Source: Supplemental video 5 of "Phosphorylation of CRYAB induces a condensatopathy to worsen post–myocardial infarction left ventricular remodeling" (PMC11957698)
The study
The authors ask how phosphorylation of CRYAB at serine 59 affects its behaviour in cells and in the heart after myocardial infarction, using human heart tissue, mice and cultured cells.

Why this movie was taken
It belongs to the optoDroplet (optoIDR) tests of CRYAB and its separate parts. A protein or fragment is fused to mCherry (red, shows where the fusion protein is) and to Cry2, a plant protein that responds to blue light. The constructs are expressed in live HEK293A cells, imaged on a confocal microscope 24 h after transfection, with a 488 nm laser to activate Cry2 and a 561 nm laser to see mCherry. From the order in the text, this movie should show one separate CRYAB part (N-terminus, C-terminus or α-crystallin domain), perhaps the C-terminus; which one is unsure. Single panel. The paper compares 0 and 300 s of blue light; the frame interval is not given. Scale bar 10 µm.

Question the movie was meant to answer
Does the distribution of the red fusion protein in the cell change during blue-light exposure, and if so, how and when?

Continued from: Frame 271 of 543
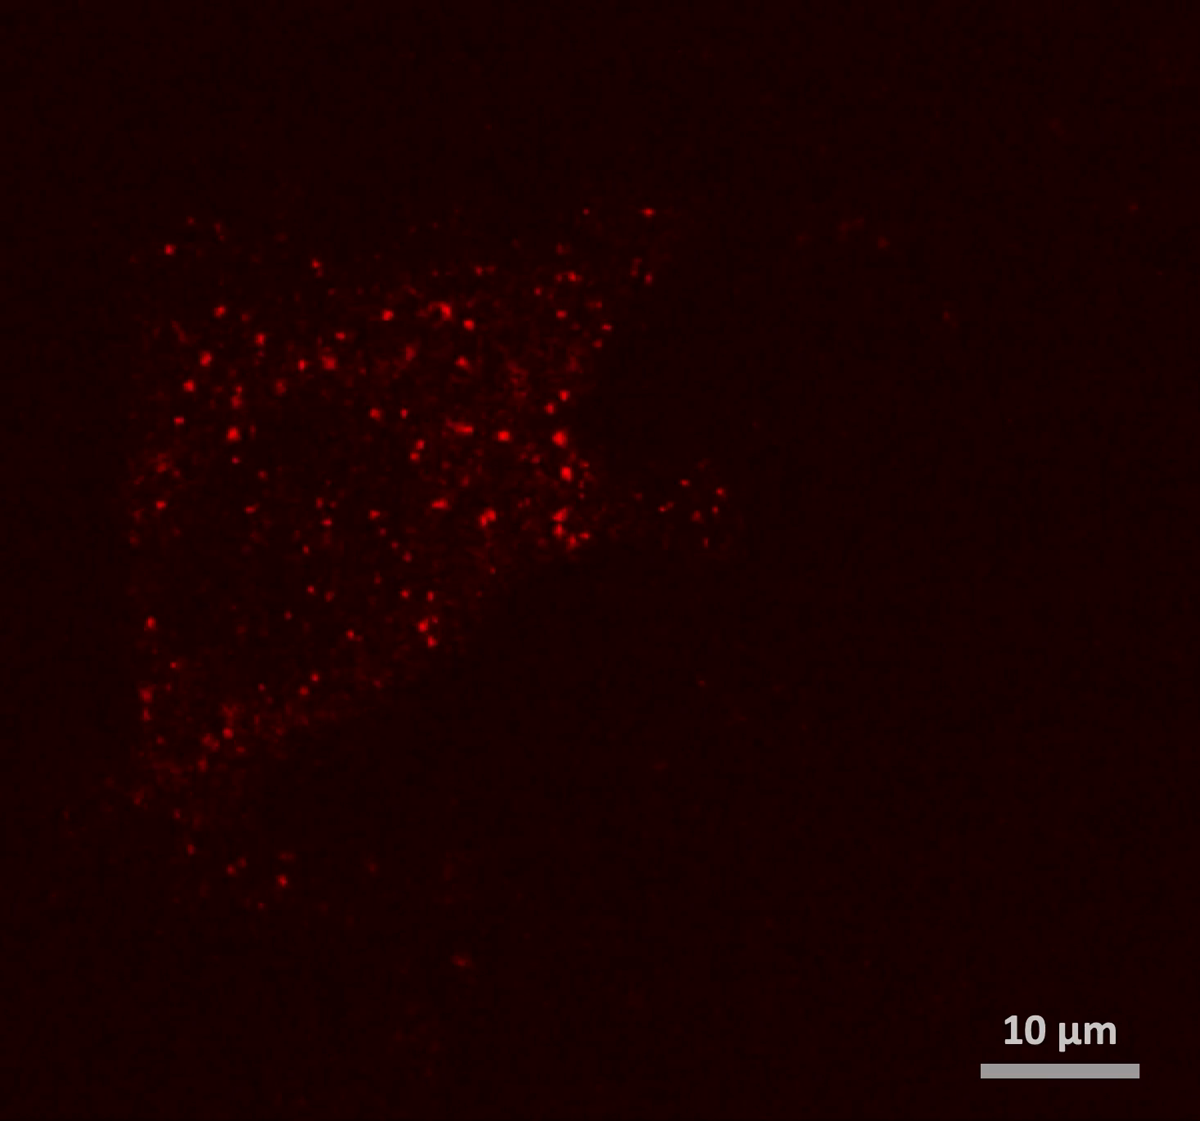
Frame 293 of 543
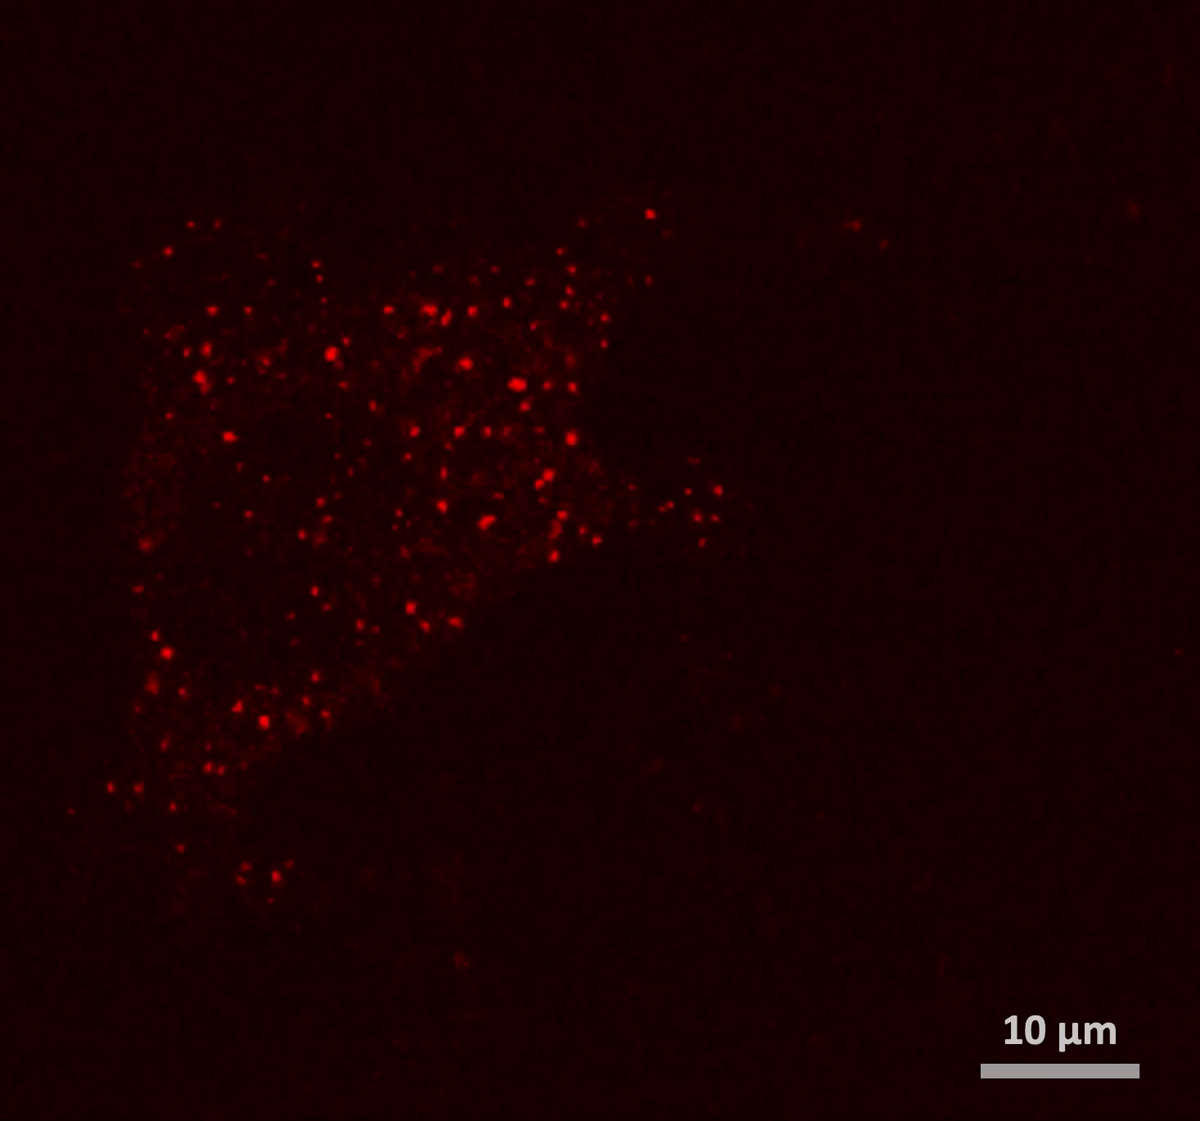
The cell is still making new CRYAB assemblies: bright puncta climb from about 80 to just over 100, now including more small ones in the cytoplasm above the nucleus and toward the short projection. Most remain under 1 µm, and a few are brighter and more compact. Dispersed mCherry changes little over this interval, while the cytoplasm's average signal holds or rises slightly, so some of the added material may have entered the plane from other depths as well as by continued Cry2-driven recruitment.

Above the nucleus, two neighbouring spots give way to one brighter spot by frame 278, but companions lie beside the brighter spots there again by frame 283, so movement in depth explains this better than merger.

The elongated pair in the central cytoplasm stays unrounded through frame 293, so these assemblies may adhere or relax slowly rather than fuse like a fluid. The upper-extension spot has brightened again, so its earlier dimming was probably axial movement, not loss. Specks outside the cell body flicker between diffuse and compact without lasting gain, which fits debris or thin processes moving in depth and argues against a general rise in gain.

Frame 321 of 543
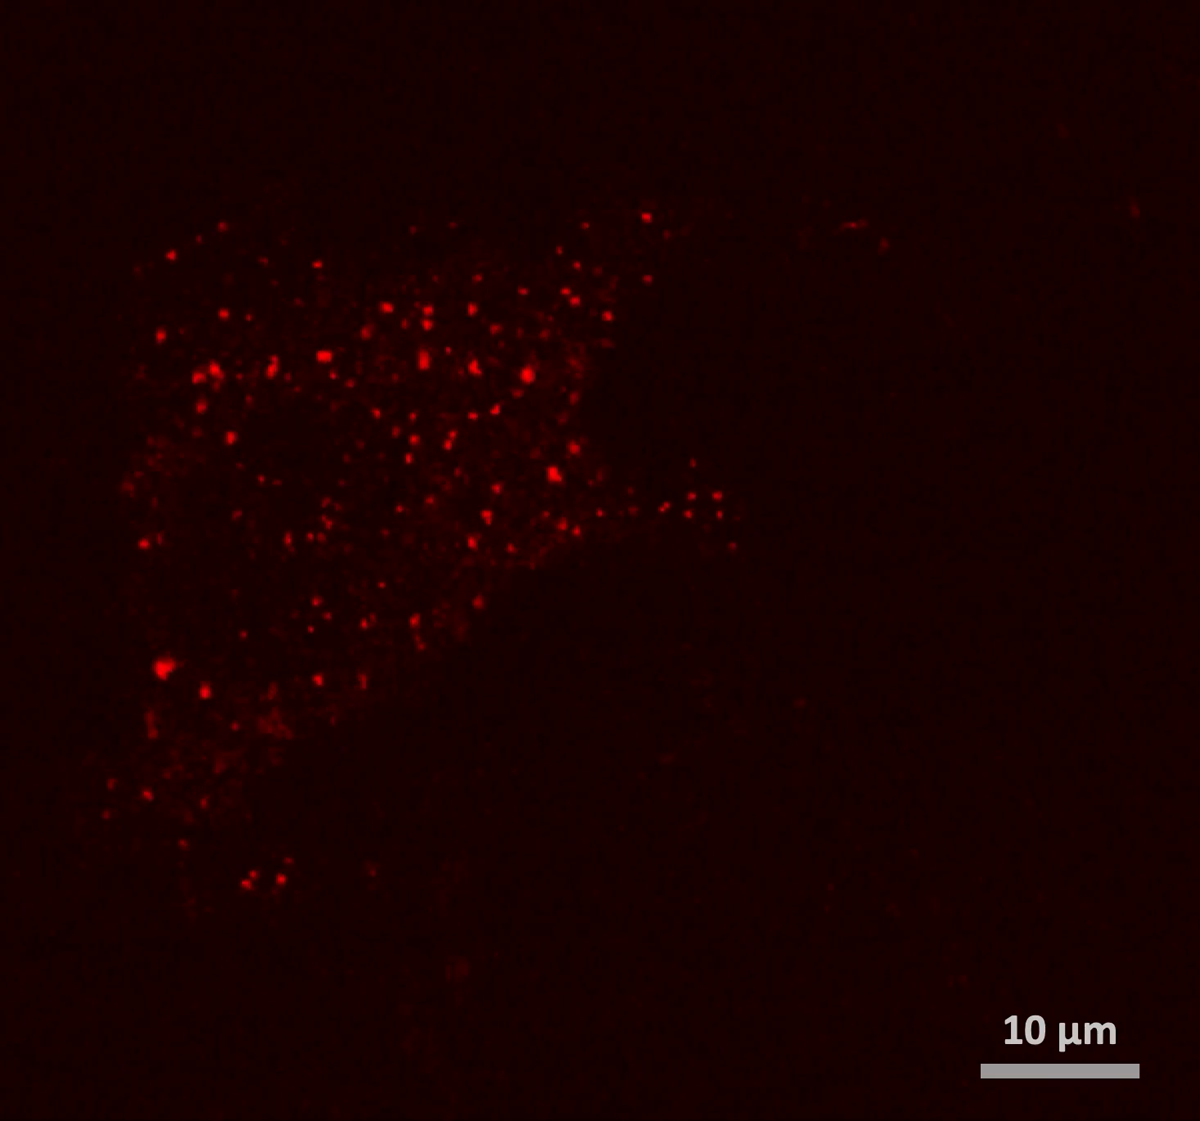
The cell has stopped adding many new CRYAB assemblies but still feeds the existing ones: bright puncta hold near 100, while dispersed mCherry between them falls by about a seventh and the cytoplasm's average signal hardly falls. Recruitment by Cry2 therefore probably continues, now mainly as growth rather than nucleation.

Local consolidation adds to this. The clearest case lies at the cell margin opposite the short projection. Two small puncta about 1.4 µm apart are replaced by a larger one with a close satellite by frame 302, then by a single bright body that persists. At frame 321 it is about 1.4 µm across, among the largest in the cell, and lobed rather than round. Collision and sticking, with Cry2 bridging the fragments, probably built it, although the merger itself falls between scans and assemblies moving into focus could contribute. The lobed outline suggests slow relaxation, as in a gel-like or adhesive cluster, but it could also be several unresolved puncta.

Puncta above the nucleus stay near their sites, and those in the short projection remain small. The earlier elongated pair can no longer be traced securely, so it gives no further evidence about fusion.

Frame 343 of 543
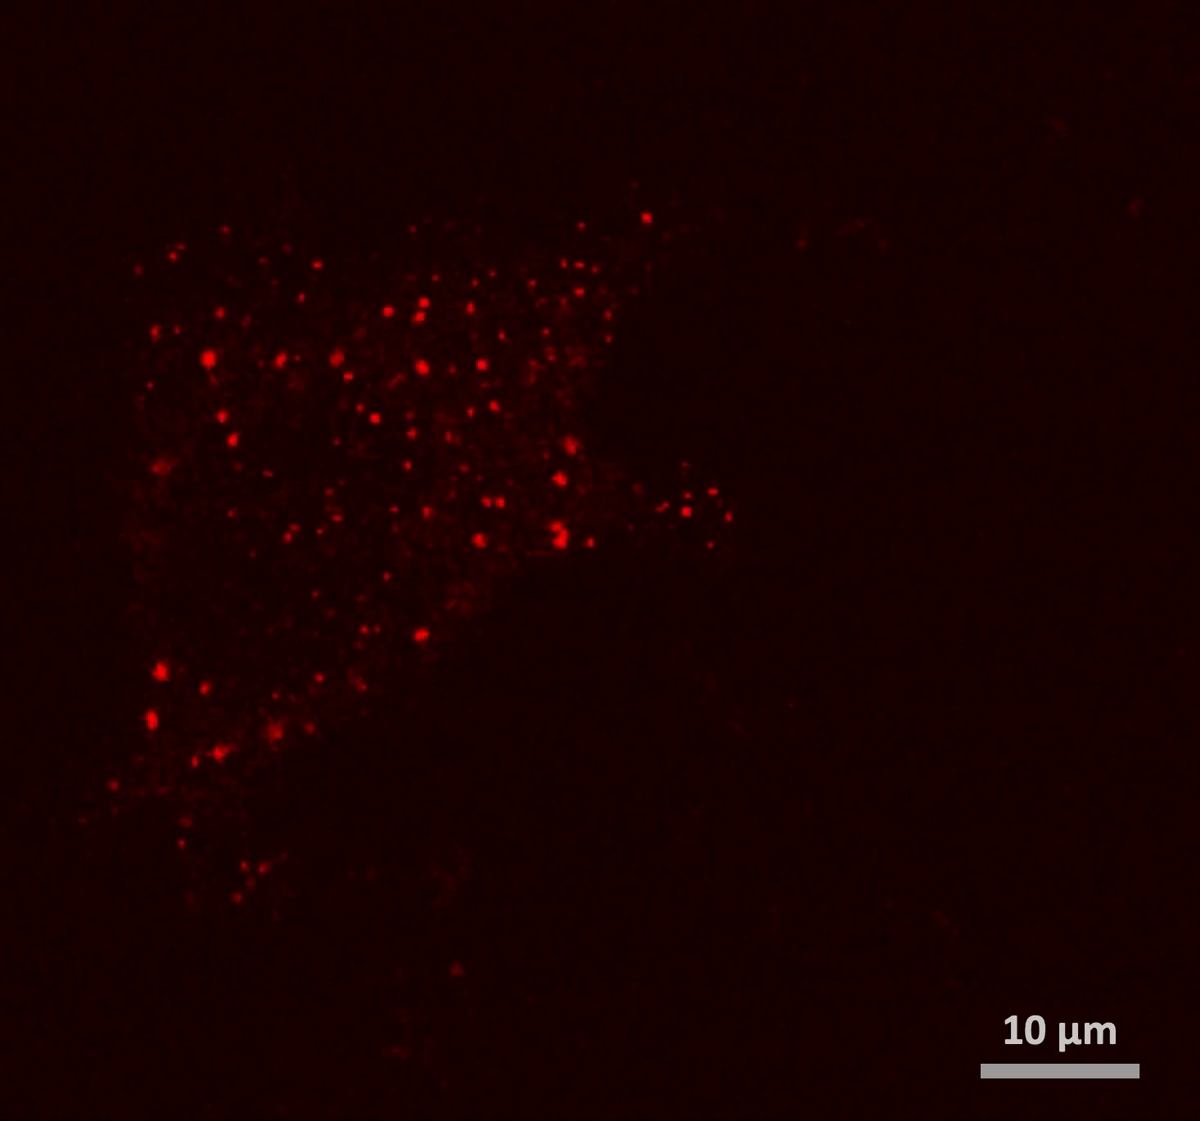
The cell continues to consolidate its CRYAB assemblies, and it now gives the best evidence so far for fusion. Above the nucleus, neighbouring puncta come into contact by frame 328, form one elongated body by frame 339, and are replaced by a single, nearly round spot about 1 µm across at frame 343. If the movie spans 300 s evenly, the last step took only a few seconds. This weakens the earlier gel-like reading, although movement in depth could mimic rounding at this size.

Not every contact resolves this way: puncta beside the base of the short projection touch but remain lobed, so relaxation may vary with size, age or tethering. The large marginal body is now smaller and more compact, through tightening, rotation or a shift in depth. Below it, a diffuse patch gives way to a bright spot by frame 328 that persists, consistent with local gathering.

Small puncta are now fewer in the central cytoplasm, as coarsening predicts, but one bright punctum also fades there, so axial movement probably contributes.

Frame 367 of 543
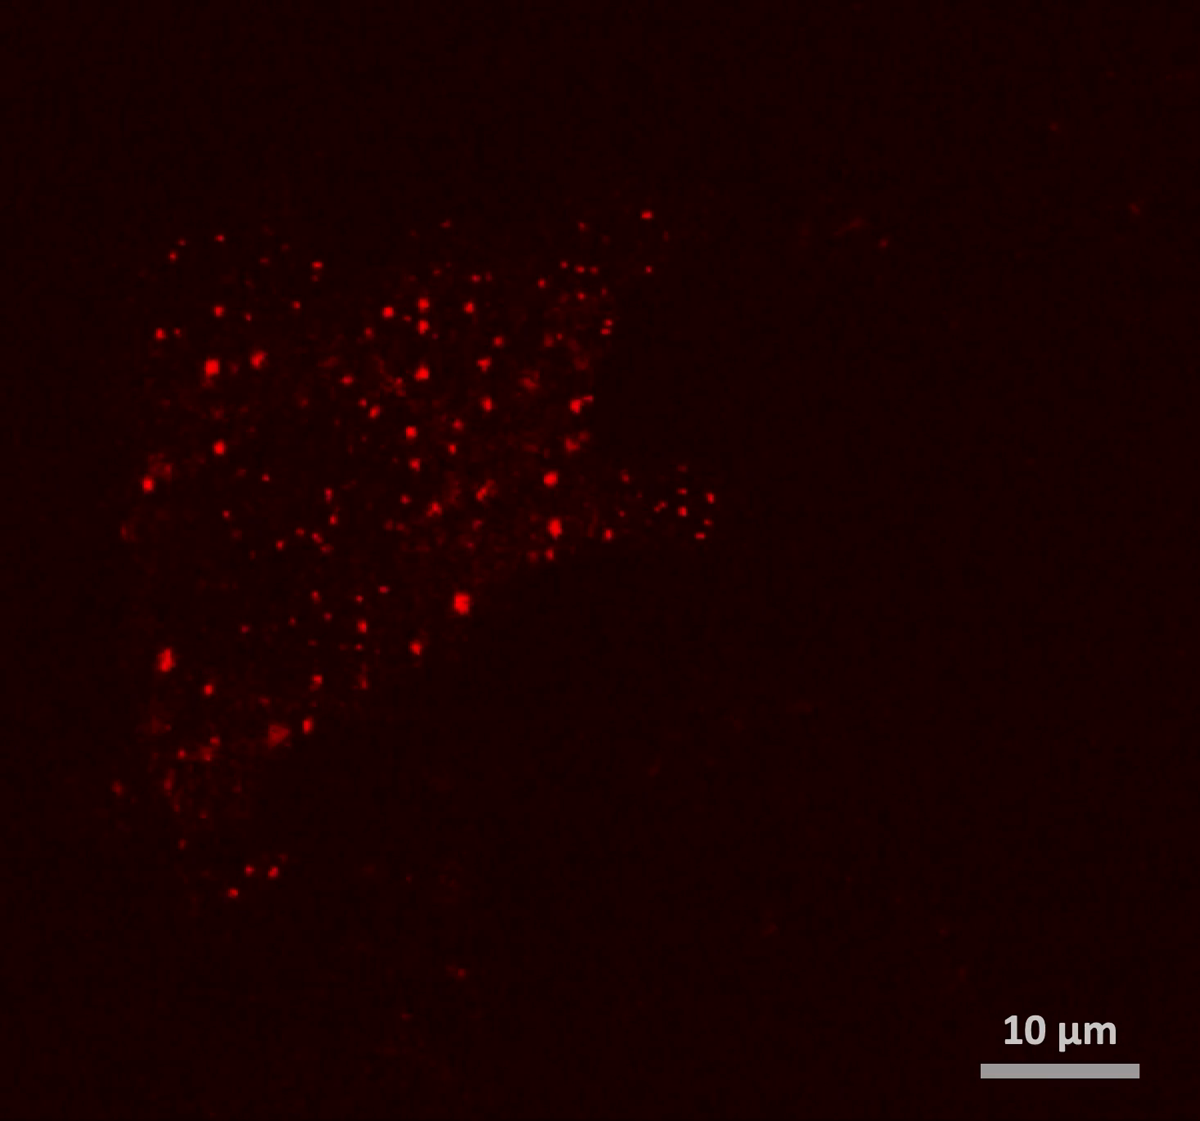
The cell adds few new assemblies and mostly grows, moves and rearranges those it has. Puncta number stays near 95, but mCherry between them is still slowly thinning, to a little under 60% of its level before clustering, so recruitment has slowed rather than stopped.

The lobed cluster beside the base of the short projection gives way by frame 367 to one rounder body, about 1 µm across, with small puncta nearby. Partial fusion fits, but so does separation of lobes that only touched. Above the nucleus, bright round bodies persist, and two neighbours move from about 4.5 to 3 µm apart without meeting, so mobility could still feed later encounters. In the short projection, the group of puncta begins to draw together and toward the cell body, an early hint that the projection itself may be pulling back.

At the margin between the nucleus and the short projection, a diffuse patch becomes a compact bright body at frame 359 and stays so, but another patch toward the lower extension sharpens at 359 and blurs again by 367. The spot I earlier read as local gathering below the large body opposite the projection has also faded back to a patch, so axial movement now explains it better. Such patches are probably out-of-focus assemblies, making single-plane counts unreliable.

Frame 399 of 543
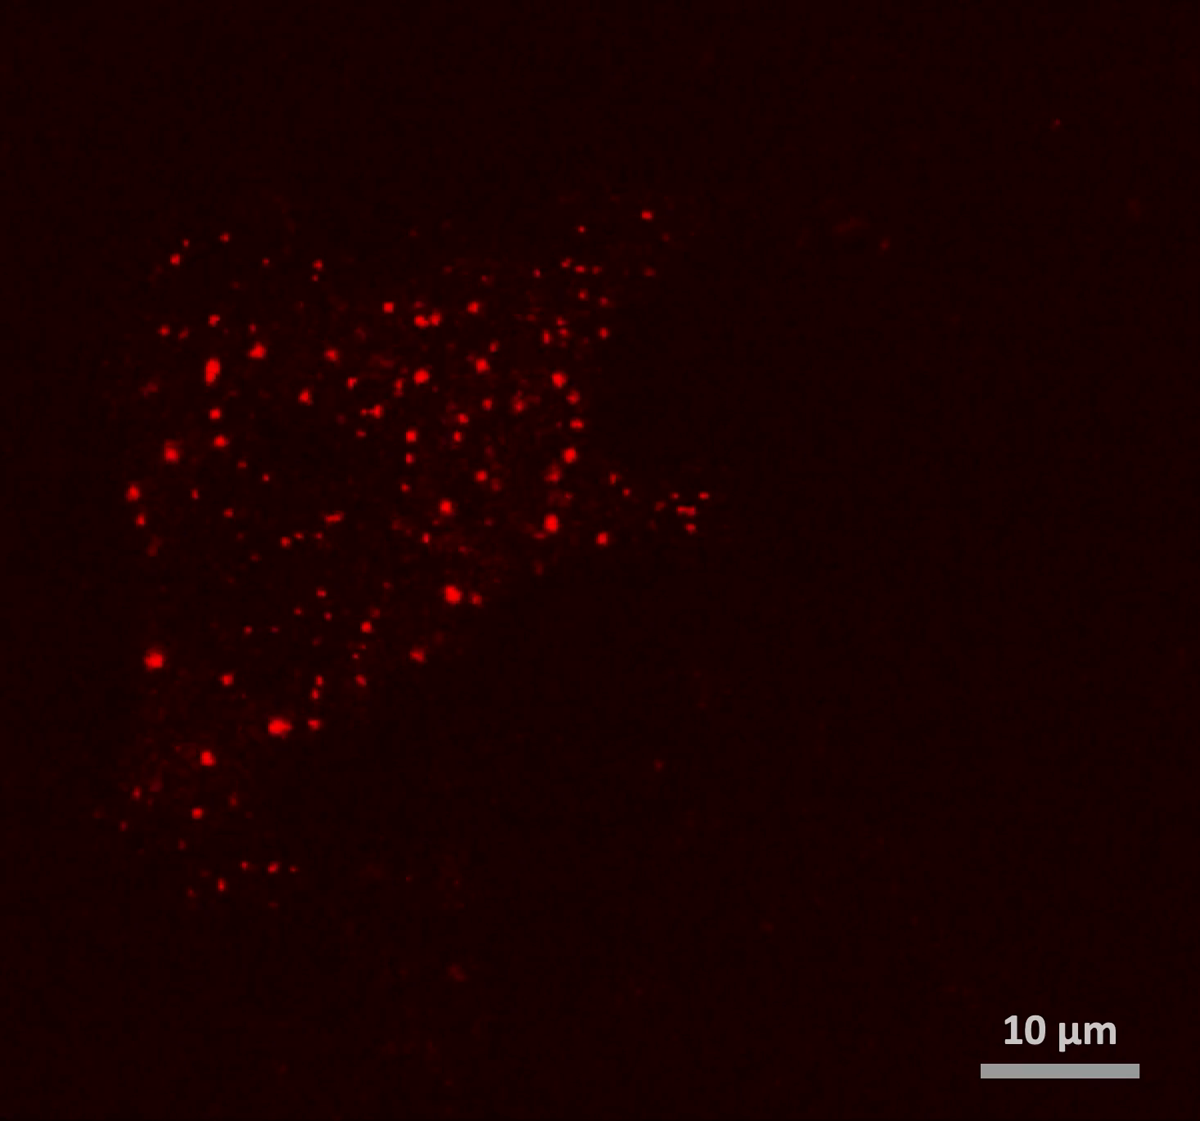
The cell keeps consolidating its CRYAB assemblies, with little sign of a new wave of nucleation: puncta number stays near 100 while the typical punctum is brighter than some 50 frames ago. The lobed body at the cell edge opposite the short projection becomes rounder by frame 383 and is still compact at 399, about 1.1 µm across, consistent with relaxation after fusion. Near the lower extension, neighbouring puncta draw together and are replaced by one compact spot at frame 399, a possible merger.

Contact still does not guarantee fusion. Above the nucleus, one pair closes from about 1.4 to 0.9 µm and turns side by side, yet remains two bodies. At the margin between the nucleus and the short projection, a small satellite sits beside the large body from frame 394 without being absorbed. Cry2 bridging, tethering or separation in depth could delay merging.

The blurred patch at the margin toward the lower extension becomes compact and bright again by frame 394. Since it was also sharp at 359, this reversal supports axial movement rather than fresh condensation. The puncta in the short projection continue to shift toward the cell body.

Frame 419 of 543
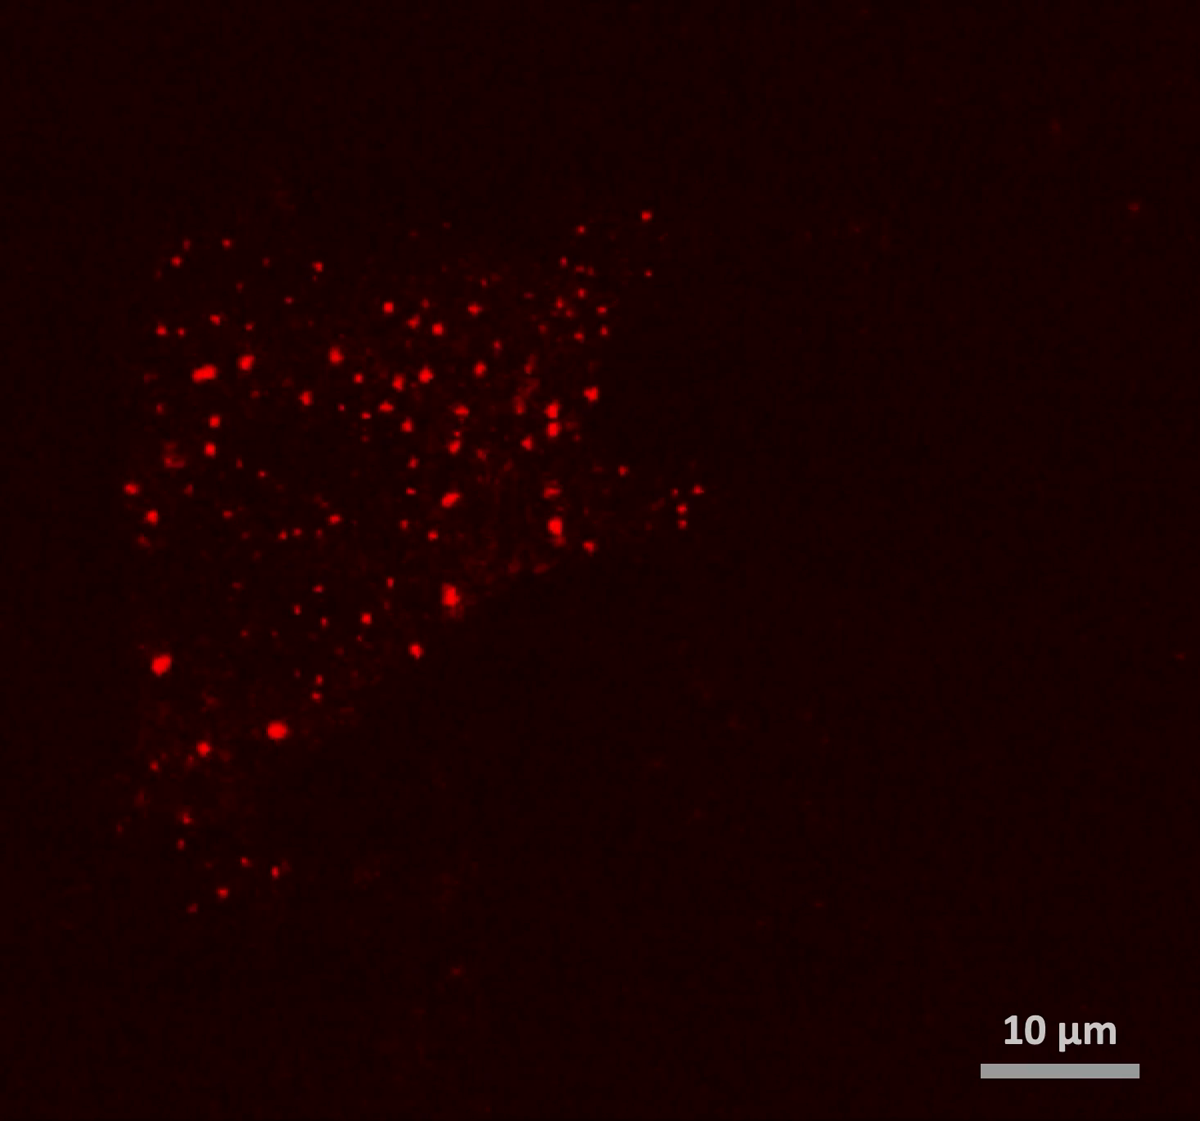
The cell is still rearranging its CRYAB assemblies rather than nucleating many new ones, and these scans weaken the case that contact usually leads to fusion. The close pair above the nucleus separates from about 1 to 1.6 µm, so those two puncta probably only touched or passed each other.

One body on the opposite side of the nucleus from the short projection stays elongated but changes orientation by frame 419, as expected if two joined assemblies turn together without quickly relaxing. The edge body I described as staying round becomes bilobed at frame 406, compact at 409 and slightly oblong at 419, so its earlier rounding is not secure evidence of fusion.

Along the lower margin, one large body becomes a nearly round spot about 1.3 µm across as its satellite disappears. Absorption fits, but the satellite had already dimmed and could have moved in depth. Another edge body blurs into a patch, which suggests axial movement more than dissolution.

